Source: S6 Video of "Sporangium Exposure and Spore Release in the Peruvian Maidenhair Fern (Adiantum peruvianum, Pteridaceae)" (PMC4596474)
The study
The authors examine how this fern exposes its sporangia (spore capsules) and liberates its spores, using microscopy, time-lapse filming and high-speed filming of greenhouse-grown plants.

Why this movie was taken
It is one of several high-speed recordings of the fast motion of single sporangia. A ripe sporangium splits on drying into two cups, apical and basal, connected by the annulus, a band of specialised cells. Here one sporangium was gripped at its stalk with tweezers and filmed in air through a microscope, at about 22-25 °C and 50-60% relative humidity. The plant is untreated wild material; there is no stain or fluorescent marker, and the greyscale image is ordinary light microscopy. Single panel. Recorded at 20,000 frames per second (50 µs between recorded frames), played back at 20 frames per second. No clock or scale bar is printed; for size, an intact sporangium is about 310 µm long and a spore about 50 µm across. Which end of the image is which cup is not labelled.

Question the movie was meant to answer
How do the annulus and the rest of the sporangium move over time, and what happens to any spores?

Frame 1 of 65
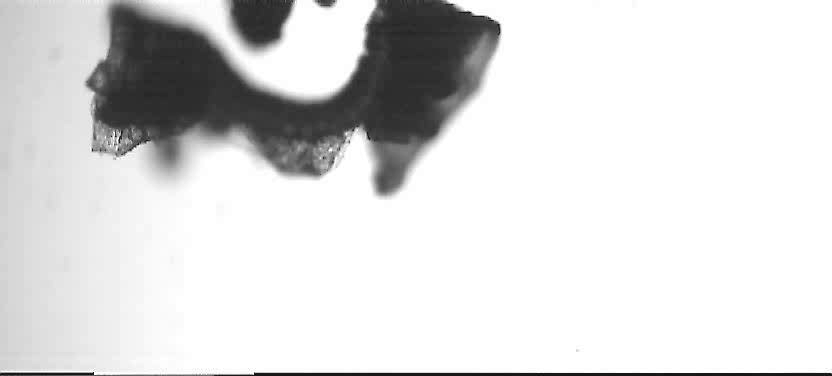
The subject is a single-use catapult, a leptosporangiate fern sporangium whose apical and basal cups are joined by the annulus. In fern annuli generally, each cell has a thin outer wall and thick inner and radial walls. As evaporation shrinks the cell water, cohesion and adhesion pull the thin walls inward and draw the radial walls together. The band straightens, tears the capsule open and bends backward, storing elastic energy. When the water cavitates, the tension collapses and the annulus springs shut, which can fling out spores. At 50 µs per recorded frame, these 65 frames span about 3.2 ms, enough to ask how fast that recoil runs, whether it slows or stops partway, and what leaves the cups.

The sporangium is already open: two opaque masses, presumably the cups, lie far apart, joined by a strongly curved dark band that is probably the annulus. Thin, translucent flaps, probably torn capsule wall, hang mostly on the band's convex side. This suggests that its former inner face is turned outward and that the annulus is bent back and loaded, though one frame cannot prove tension. No free spore is identifiable; any still in the cups are hidden, and the blurred body below one cup could be a spore or out-of-focus tissue.

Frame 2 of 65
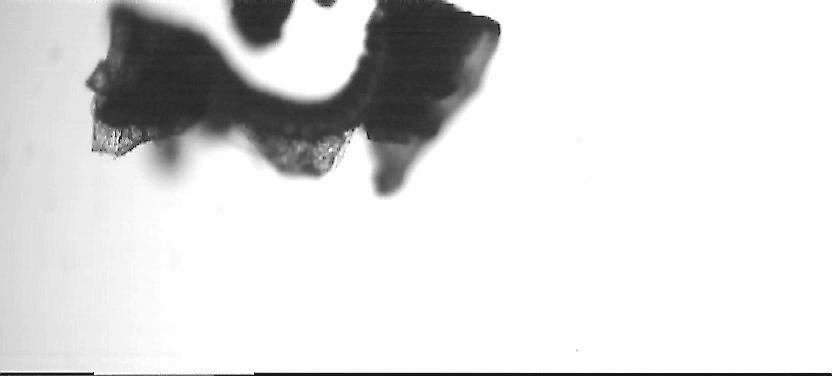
The sporangium holds still over these 50 µs: the annulus keeps the same backward curve, the two presumed cups stay equally far apart, and neither the torn wall flaps nor the blurred body beside one cup shifts. No spore leaves.

Recoil has therefore not visibly begun. Evaporative bending in fern annuli generally takes seconds to minutes, far too slow to register in one 50 µs step, so a sporangium still being loaded and one whose bending has stalled would look equally motionless here. If the annulus is under tension, its cell water is probably still intact and balancing the elastic pull of the bent walls. Cavitation itself cannot be checked, because the annulus is too dark to show bubbles inside its cells; the first sign of it would be movement of the cups. This interval gives a resting baseline for timing that movement.

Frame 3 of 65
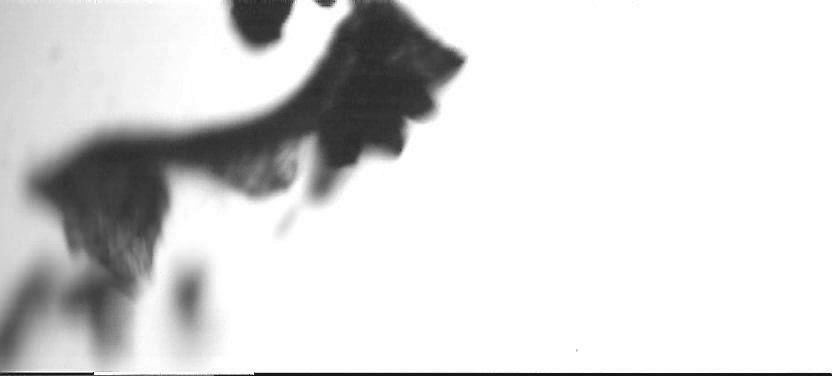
The annulus has fired: between two recorded frames, at most 50 µs, it springs from its tight backward curve to a shallow, nearly straight band. This supports the earlier inference that it was loaded. Cell water has probably cavitated in many annulus cells almost together, freeing the bent walls to recoil, although no bubbles are visible.

One cup swings through a large arc toward the side where the capsule wall is torn, its outer tip crossing most of a sporangium length, which implies speeds of metres per second. It is probably the apical cup, because in another recording of this species the stalk joins the other one. That partner cup is also kicked, tilting by very roughly 15° and shifting by about a spore diameter, so the recoil jolts the whole sporangium on its stalk.

The fast cup has emptied, at least largely. Opaque before the snap, it now lets light through its torn wall, and several blurred bodies lie beyond it, probably the last of its spores in view. The partner cup is still opaque, and rounded lobes bulging at its mouth are probably spores lagging behind the kicked cup.

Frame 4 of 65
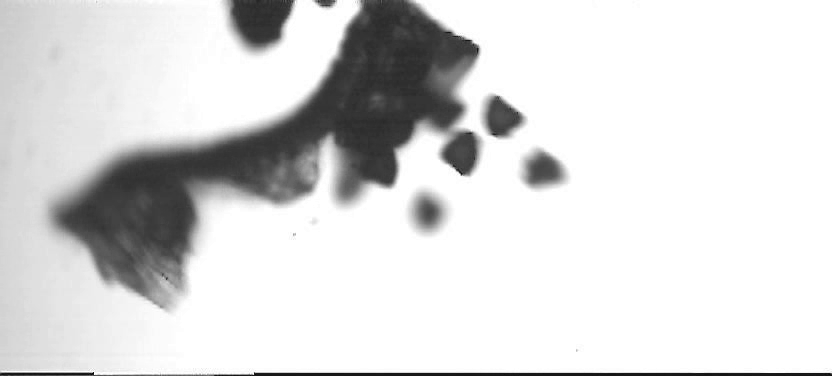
The sporangium is now shedding spores from the cup that turned less. Four separate bodies lie just beyond its mouth, where lobes bulged 50 µs ago. Several have triangular outlines, as expected of tetrahedral fern spores, so at least some of those lobes were probably spores. They have moved roughly one to two spore diameters, at least 1-2 m/s, since they may have been free for only part of the interval. Further lobes remain at the mouth.

The kicked sporangium is springing back on its stalk. The partner cup tilts back by about 5° and the other cup turns by nearly the same angle, so although the far cup moves almost a spore diameter, the annulus between them hardly changes shape. The snap has therefore halted in a half-open posture, and what moves now is mostly the whole sporangium. The spores outrun the cup they left several-fold, so they probably got their speed in a brief jerk that these frames do not resolve, either the kick or the start of the rebound. The blurred bodies beyond the far cup have gone, probably out of view, which favours flying spores over attached wall.

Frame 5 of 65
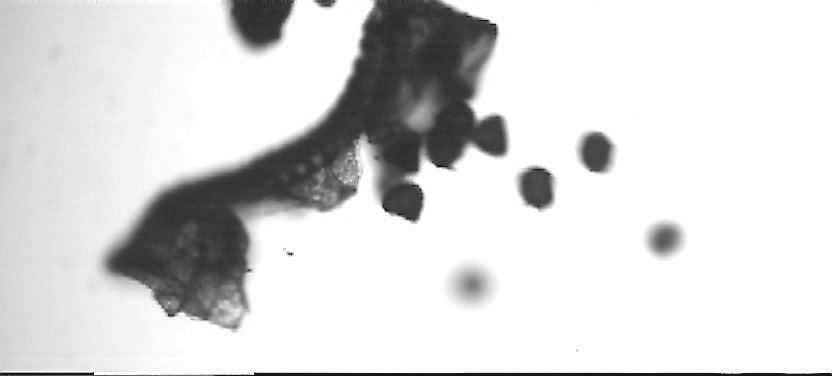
The first four spores coast away from the less mobile cup, each covering roughly two to four spore diameters in 50 µs, about 2-4 m/s. They fan out, their outlines change as if tumbling, and one blurs further as it leaves the focal plane. At least two more follow more slowly, near the mouth, and a light gap opens inside the cup where spores had been packed.

The sporangium completes its swing back on the stalk while the annulus begins to close again. The partner cup tilts back by about 8-9° to almost its resting position before the snap. The other cup is carried with it by more than a spore diameter and turns about 3° further than its partner. So most of its travel is whole-body rebound, and the smaller remainder is bending of the annulus, perhaps because the far cup keeps swinging by inertia as its base is brought to rest. Beaded cells now show along the annulus. Its pale spots were already faintly present before the snap, so they may be thin wall, and their presence is no proof of gas-filled lumens.

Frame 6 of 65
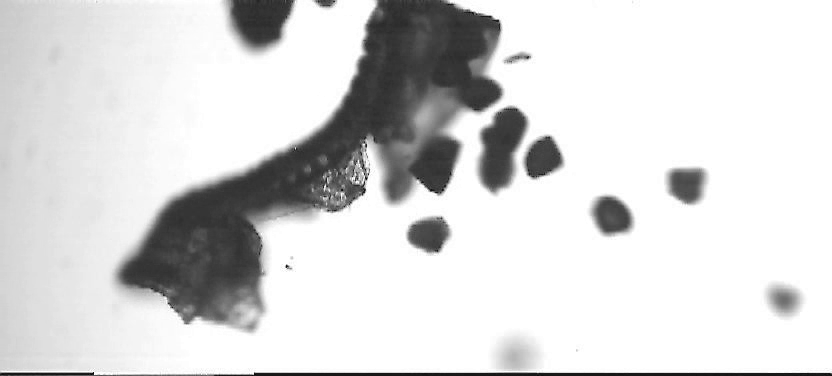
The sporangium sends out a second, slower group of spores while its bounce on the stalk dies down. The four leading spores still cover about two to four spore diameters per 50 µs (roughly 2-4 m/s), so air drag has barely slowed them, as expected when a 50 µm spore takes milliseconds to lose its speed in air. Behind them, the dark mass at the cup's mouth breaks into several angular spores moving about 1-2 m/s. Another now protrudes from the mouth, and the pale gap inside the cup widens. The later spores were probably held back by neighbours or wall, or released after the cup had slowed. A thin sliver outside the cup is probably torn wall.

The opposite cup advances only about half a spore diameter, far less than before, but that drop reflects the whole sporangium coming to rest. The partner cup tilts a further 1-2°, slightly past its resting position, while the annulus closes by about 3°, as much as in the previous interval. Closure therefore continues at an even pace, and the band is still broadly open.

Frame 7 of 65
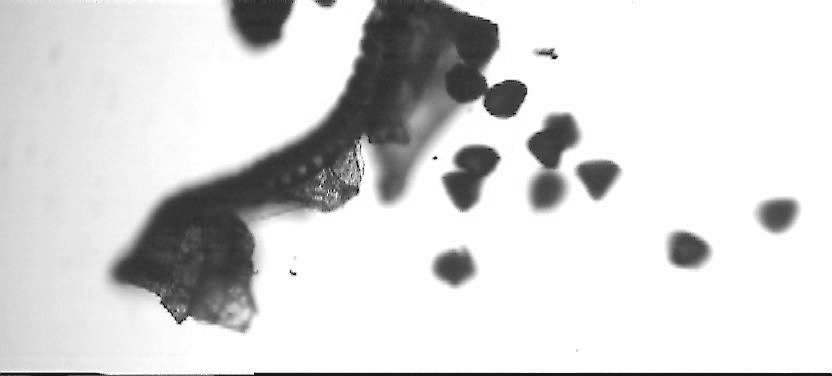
The less mobile cup keeps emptying, and each later spore leaves more slowly. The two leaders still in view coast at about 2-2.5 m/s and the spores behind them at roughly 1-1.6 m/s, while the two nearest the mouth advance at only about 0.5-0.7 m/s. Since air has hardly had time to slow them, this gradient probably records release conditions: the first spores kept the cup's peak speed, while later ones left as it slowed or were held by neighbours. The clump noted earlier separates into tumbling, angular spores, so they are not firmly glued together. Their departure uncovers a translucent flap of probable capsule wall, so the "gap" I described may partly be wall rather than empty space.

The opposite cup and adjoining annulus drift about a quarter spore diameter backward, but the annulus does not reopen. Both cups tilt back together by about 1.5°, so the whole sporangium is swinging back from its small overshoot on the stalk. The angle between the cups barely changes, which means closure nearly pauses for this interval.

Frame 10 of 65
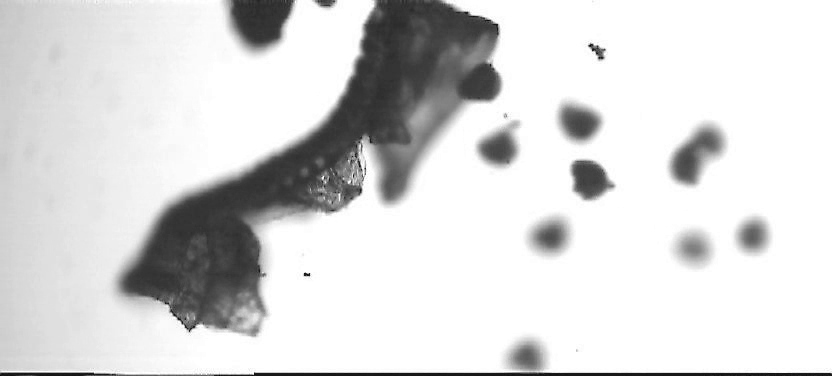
The sporangium has stopped bouncing and its annulus now bends slowly, while the spores it threw keep coasting on inertia. Over 150 µs the mobile cup swings about a quarter spore diameter toward its partner, roughly 0.09 m/s, turning about 3°, while the partner cup and its wall flap hold almost still. The annulus itself is therefore flexing, about a third as fast as during the stalk's rebound. A slow relaxation is probably taking over from the elastic recoil, though a late stage of damped elastic motion would look similar.

The less mobile cup releases stragglers. Two spores leave its mouth at about 0.6 m/s, and another follows along the exposed wall flap at only about 0.3 m/s, continuing the speed gradient. Spores farther out still travel at about 1-1.3 m/s. Most blur as they leave the focal plane, so the spray spreads in depth and these speeds are minimum values. Two spores show small projections, possibly adhering wall fragments. Two others stay overlapped while moving together, so they may be stuck or merely aligned in view. Counting those already gone, at least 14 spores have come from this cup.

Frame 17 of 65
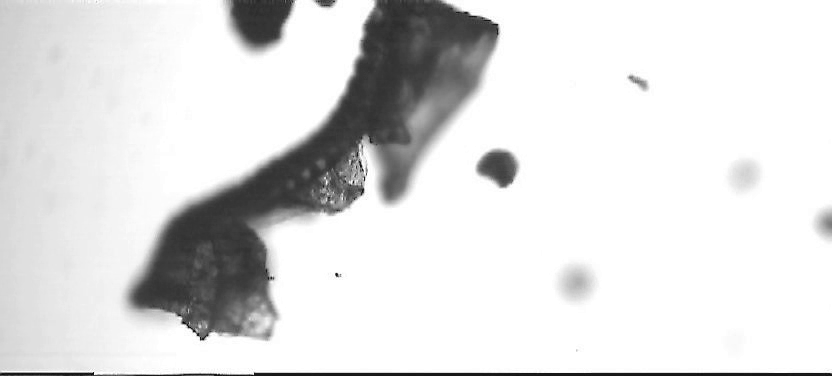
The sporangium has stopped releasing spores and settles into slow closure. Over 350 µs the mobile cup creeps about a third of a spore diameter toward its partner, at roughly 0.04-0.05 m/s, while the partner cup holds still, so the annulus is bending. This drift is about half as fast as in the previous interval, keeps one direction, and is far slower than the initial recoil. It therefore suggests a damped relaxation, probably water being squeezed through the porous annulus walls. A single long, damped swing is not yet excluded.

The last straggler clears the wall flap and tumbles away at a steady 0.3 m/s, its outline changing from rounded to notched. A sharper spore farther out, moving at about 0.9 m/s, slows by less than a tenth, confirming that air drag is weak on this timescale. The overlapped pair drew apart before leaving view, so those spores were not stuck together. No further spore emerges. The less mobile cup, once opaque, now lets light through as its partner does, so both look largely empty, although a few spores could remain out of sight.

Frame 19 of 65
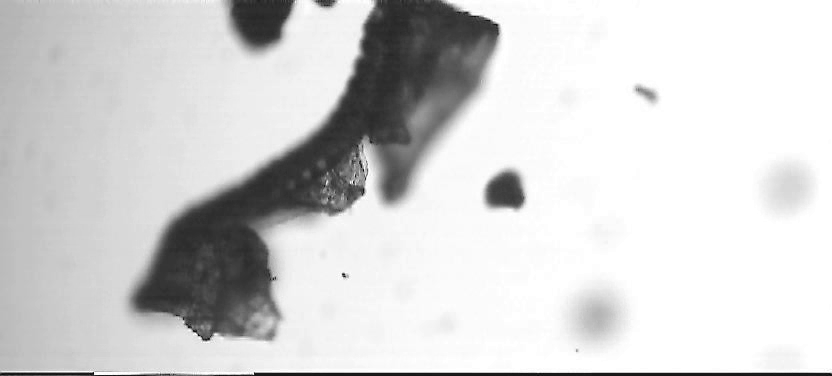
The sporangium keeps creeping shut. The mobile cup gains slightly less than a tenth of a spore diameter on its partner over 100 µs, about 0.04 m/s, while the partner cup barely moves. The direction and rate match the previous interval, which fits slow relaxation as water moves through the annulus walls. With so small a step, part of one long elastic swing could still look the same. No new spore leaves either cup.

The last straggler coasts at about 0.25-0.3 m/s and keeps tumbling, its outline changing from notched to flat-sided opposite a rounded back. This fits a tetrahedral spore, with a convex distal face and flatter proximal faces, seen from changing angles. Two spores outside the focal plane still travel at roughly 0.5 m/s; their sudden extra blur coincides with an image-wide quality change, so it says little about their depth. A small fragment, perhaps torn wall, turns while drifting more slowly, at about 0.15 m/s.

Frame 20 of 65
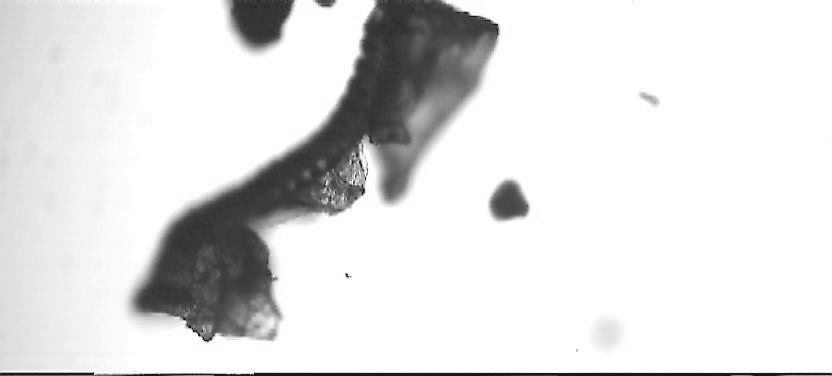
The sporangium creeps on by only about 2 µm in these 50 µs, close to the limit of what can be resolved. That is what the earlier rate of about 0.04 m/s predicts, so slow closure is probably continuing without a pause, and a renewed fast recoil is ruled out. The partner cup and its exposed wall flap keep their positions. No further spore emerges.

The last straggler coasts on at about 0.3 m/s, and its flat-sided outline turns into a rounded triangle. Tumbling therefore continues, and the new profile again suits a tetrahedral spore seen from another angle. One defocused spore keeps roughly 0.5 m/s and the small fragment travels at about 0.1 m/s, with no clear braking by air in so short a step. The second defocused spore is no longer visible, but the whole background brightened at once, so it was probably washed out and its loss says nothing about its flight.

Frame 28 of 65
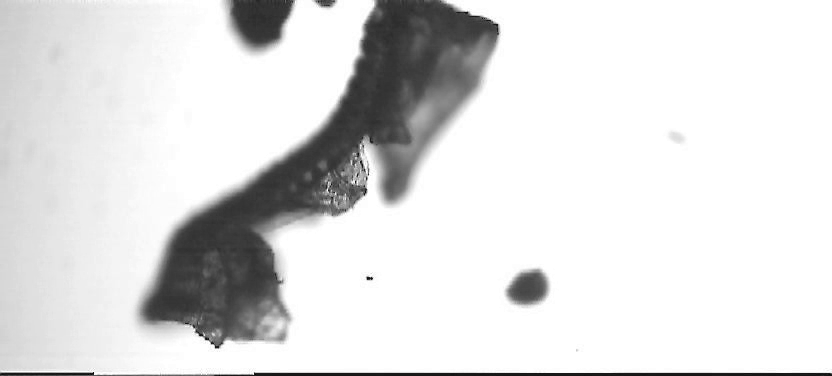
The sporangium is still closing slowly. Over 400 µs the mobile cup swings another quarter to third of a spore diameter, while the partner cup and its flap stay put, so the bending lies in the annulus. The cup's turning has eased from about 0.6° to 0.4° per 50 µs since the stragglers left, gradually and without reversal, which makes a damped elastic swing less likely and suggests a resisted relaxation. Water moving through the annulus walls could supply that resistance, but so could viscous yielding of the wall material; motion alone cannot separate them.

The last straggler coasts at a steady 0.3 m/s or so and turns about a quarter revolution, keeping a similar flat-sided outline. That is a spin near 600 revolutions per second, probably imparted by uneven contact as it left the cup, with no obvious braking by air. The remaining defocused spore leaves view, and neither cup sheds another.

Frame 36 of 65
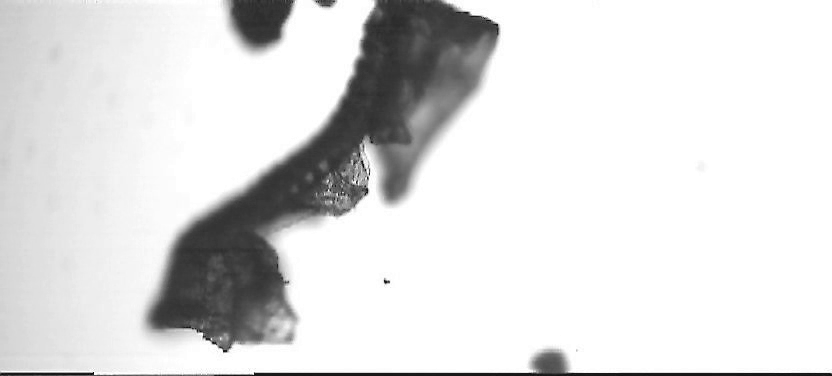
The sporangium keeps closing and slows a little further: over 400 µs the mobile cup's free edge swings about a fifth of a spore diameter inward, roughly 0.025-0.03 m/s, with no reversal. The partner cup and wall flap stay still, so the annulus is still doing the bending. A slowing creep is what a resisted relaxation predicts, because the driving stress falls as the annulus nears its rest shape. Water flow through the porous walls and viscous wall yielding would both look like this.

The last visible spore is crossing out of view at about 0.25 m/s, perhaps a tenth slower than before, which is the slight braking expected from air. Its pointed side turns from sideways to downward in some 200 µs, close to 1000 revolutions per second, so my earlier figure of 600 was probably low. Two small fragments, perhaps torn wall, drift at only about 0.05 and 0.1 m/s. Neither cup releases another spore, so ejection belonged to the fast recoil and its immediate aftermath, not to this creep.

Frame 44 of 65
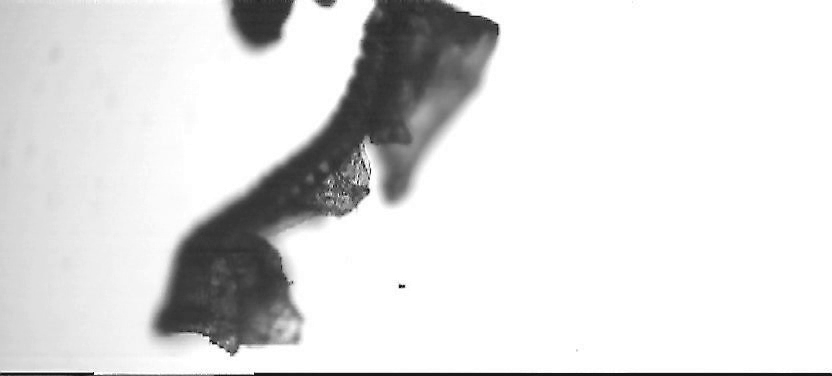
The sporangium, now apparently done with dispersal, keeps relaxing. Over 400 µs the mobile cup swings inward by nearly another fifth of a spore diameter, about 0.02-0.025 m/s, and turns about 2° rather than the 3° of the previous interval, so the creep is still slowing. Displacement shrinks along the annulus toward the partner cup, which stays still, so the band itself is bending rather than the sporangium swaying. Slowing creep without reversal still fits water being driven through the annulus walls, or viscous yielding of wall material. In another recording of this species, filmed at 1000 frames per second, the slow return goes on for hundreds of milliseconds, so closure here would probably continue well beyond this 3.2 ms recording.

The tumbling straggler has left view. A small fragment, perhaps torn wall, drifts on at about 0.05 m/s. No spore leaves either cup, though some could remain hidden inside.

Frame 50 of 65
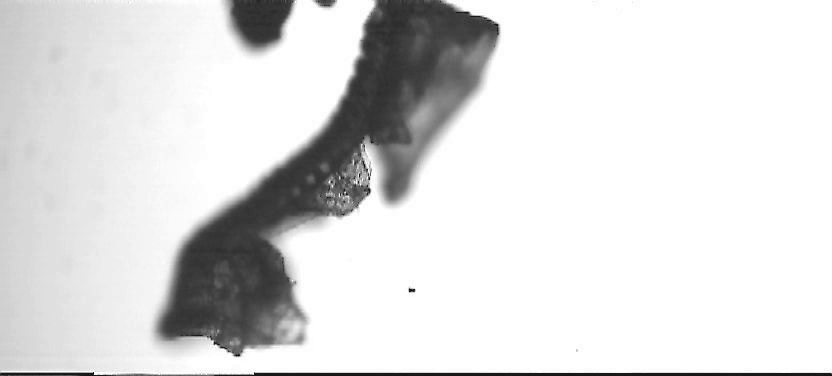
The sporangium keeps relaxing at almost the same pace: over 300 µs the mobile cup swings inward by about an eighth to a seventh of a spore diameter, roughly 0.02-0.025 m/s. The partner cup does not move, and the middle of the annulus turns a little more than half as much as the mobile cup, so the bending is spread along the band. The slow, nearly even swing still suits water-limited or viscous wall relaxation.

No spore leaves either cup. The small fragment, probably torn wall, turns as it drifts away at just under 0.05 m/s. A particle only about 10 µm across should lose most of its own momentum to air in a few tenths of a millisecond, so it is probably being carried by air stirred up during the recoil and ejection. The much heavier spores, by contrast, coasted on their own inertia.

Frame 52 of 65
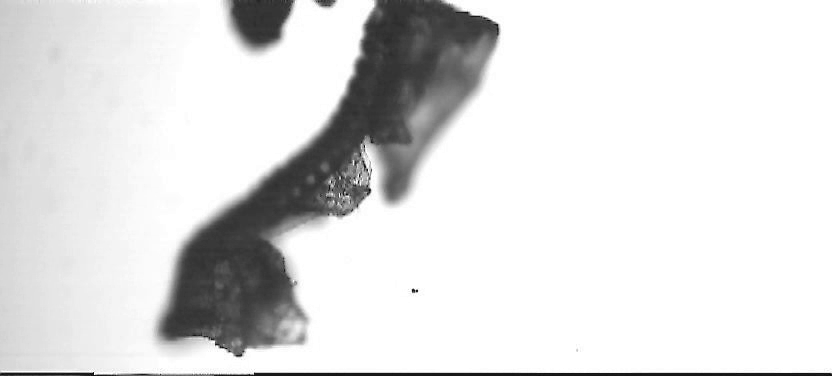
The sporangium shows at most a trace of further closure. Over 100 µs the mobile cup's free edge seems to shift inward by only a few hundredths of a spore diameter, close to the limit of what can be resolved, while the partner cup, its wall flap and the adjoining annulus stay put. This fits the earlier creep of about 0.02 m/s, which would carry the cup only about 2 µm in this time, but the step is too short to show whether the annulus is slowing. Slow relaxation by water movement or viscous wall yielding remains the likely reading.

Neither cup sheds a spore. The small fragment, probably torn wall, drifts and turns at about 0.04-0.05 m/s, still consistent with being carried by stirred air.

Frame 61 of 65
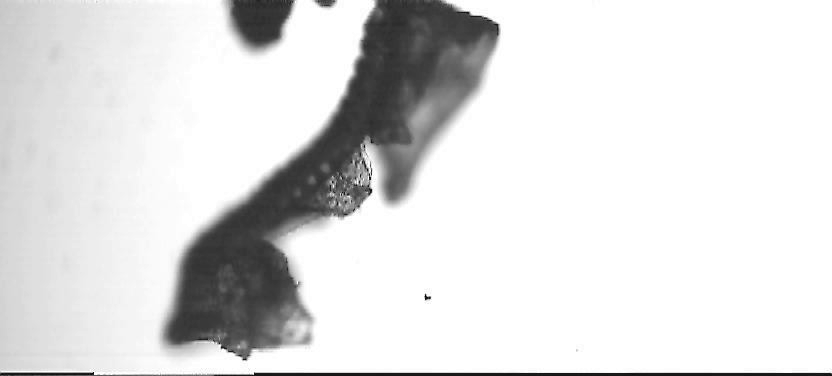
The sporangium is still creeping shut. Over 450 µs the mobile cup swings inward by about a fifth of a spore diameter at its free edge, roughly 0.02 m/s. The partner cup stays put and the middle of the annulus turns rather more than half as much as the mobile cup, so the bending is shared along the band, with the free end travelling farthest.

The swing is smooth, without jumps or reversal, and the pale spots in the annulus do not visibly change. Nothing therefore suggests that further cells are cavitating in bursts to drive it. Gradual relaxation of already released cells is more likely, limited by water flow through their walls or by viscous yielding. The cup now turns at about a third of the rate at which the creep began.

Neither cup sheds a spore. The small fragment, probably torn wall, turns and drifts at about 0.04 m/s, slower than before, as expected if the stirred air carrying it is dying down.

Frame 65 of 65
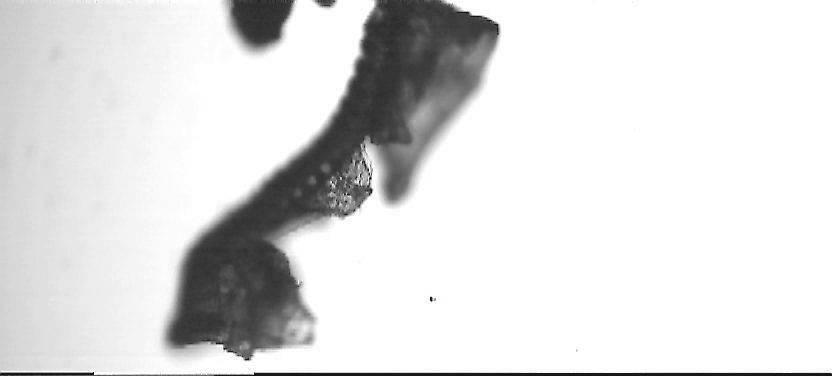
The sporangium is still closing when the recording ends. Over these 200 µs the mobile cup's free edge swings inward by slightly less than a tenth of a spore diameter, about 0.02 m/s, while the partner cup and its flap hold still. The annulus therefore keeps relaxing at the recent rate.

Neither cup sheds a spore, and the cups remain well apart. The motion thus had two regimes. An elastic snap, over within 50 µs and followed by about 200 µs of bouncing on the stalk and further closing, launched the spores. Then came a creep roughly a hundred times slower, which has turned the cup by some 19° since the bouncing ended, without ever reversing. In *Polypodium*, high-speed filming likewise found a catapult in stages with a built-in brake [PMC9039801]; water flow through the annulus wall probably supplies the damping here, though viscous wall yielding is not excluded. The end point of closure lies beyond this movie.

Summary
The sporangium works as a single-use catapult. In fern annuli generally, drying cell water pulls the band backward, storing elastic energy until the water cavitates. Here the annulus stays loaded and still for the first 50 µs, then snaps by 100 µs to a shallow curve, swinging one cup at metres per second. That cup, probably the apical one, goes from opaque to translucent in the same step, so it had shed most of its load. Cavitation is inferred, since no bubbles are identifiable.

The snap also kicks the whole sporangium, which swings back on its stalk by 200 µs, slightly overshoots at 250 µs and settles from 300 µs. By 150 µs, spores leave the less mobile cup, the leaders at about 2-4 m/s; later ones follow at falling speeds, down to 0.3 m/s. At least 14 come from this cup. The last clears its wall by about 0.6 ms, and all coast with little visible braking.

The annulus stops half-open between 100 and 150 µs, closes a few degrees more during the bounce, then creeps shut from about 0.3-0.45 ms, slowing from roughly 0.05 to 0.02 m/s without reversing. Water moving through its walls probably sets this pace, though viscous wall yielding remains possible. Closure is incomplete at 3.2 ms.

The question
This movie answers the question partly. It clearly shows a fast snap (frames 2-3), a rebound of the whole sporangium on its stalk (frames 3-7), and slow, one-way creep (frames 10-65). It also clearly shows spores leaving the less mobile cup (frames 4-10), separating, tumbling and coasting away, with none emerging after about frame 13. The mobile cup emptied between frames 2 and 3; blurred bodies beyond it were probably its last spores in view.

It does not resolve the snap's course or the mobile cup's launch, because both fall between two frames. It shows neither loading nor final closure, does not label the cups as apical or basal, and cannot exclude a few spores still hidden inside them.

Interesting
1. The two cups shed their spores differently: the mobile cup empties during the snap, the less mobile one over the next 0.5 ms as the stalk bounces, with later spores slower (frames 3-13). Two launch modes could spread landing distances. The order and gradient are fairly certain, their cause is not. Faster filming, with the stalk free or clamped at the cup, would test whether the bounce throws the second group.

2. One straggler spins at roughly 600-1000 revolutions per second (frames 19-36). Uneven contact at the cup mouth could cause this, and tumbling might alter drag or settling. Spin is certain, its rate only approximate, because a tetrahedral outline can repeat. Faster stereo filming of many spores would help.

3. The annulus halts half-open (frames 3-4) and never measurably reopens: the one backward movement (frames 6-7) is the whole sporangium swaying. The snap is therefore strongly damped, as wall-limited water flow would predict. It is one sporangium, so confidence is moderate. Replacing cell water with a more viscous fluid should slow the creep if water flow limits it, and much less if wall yielding does.

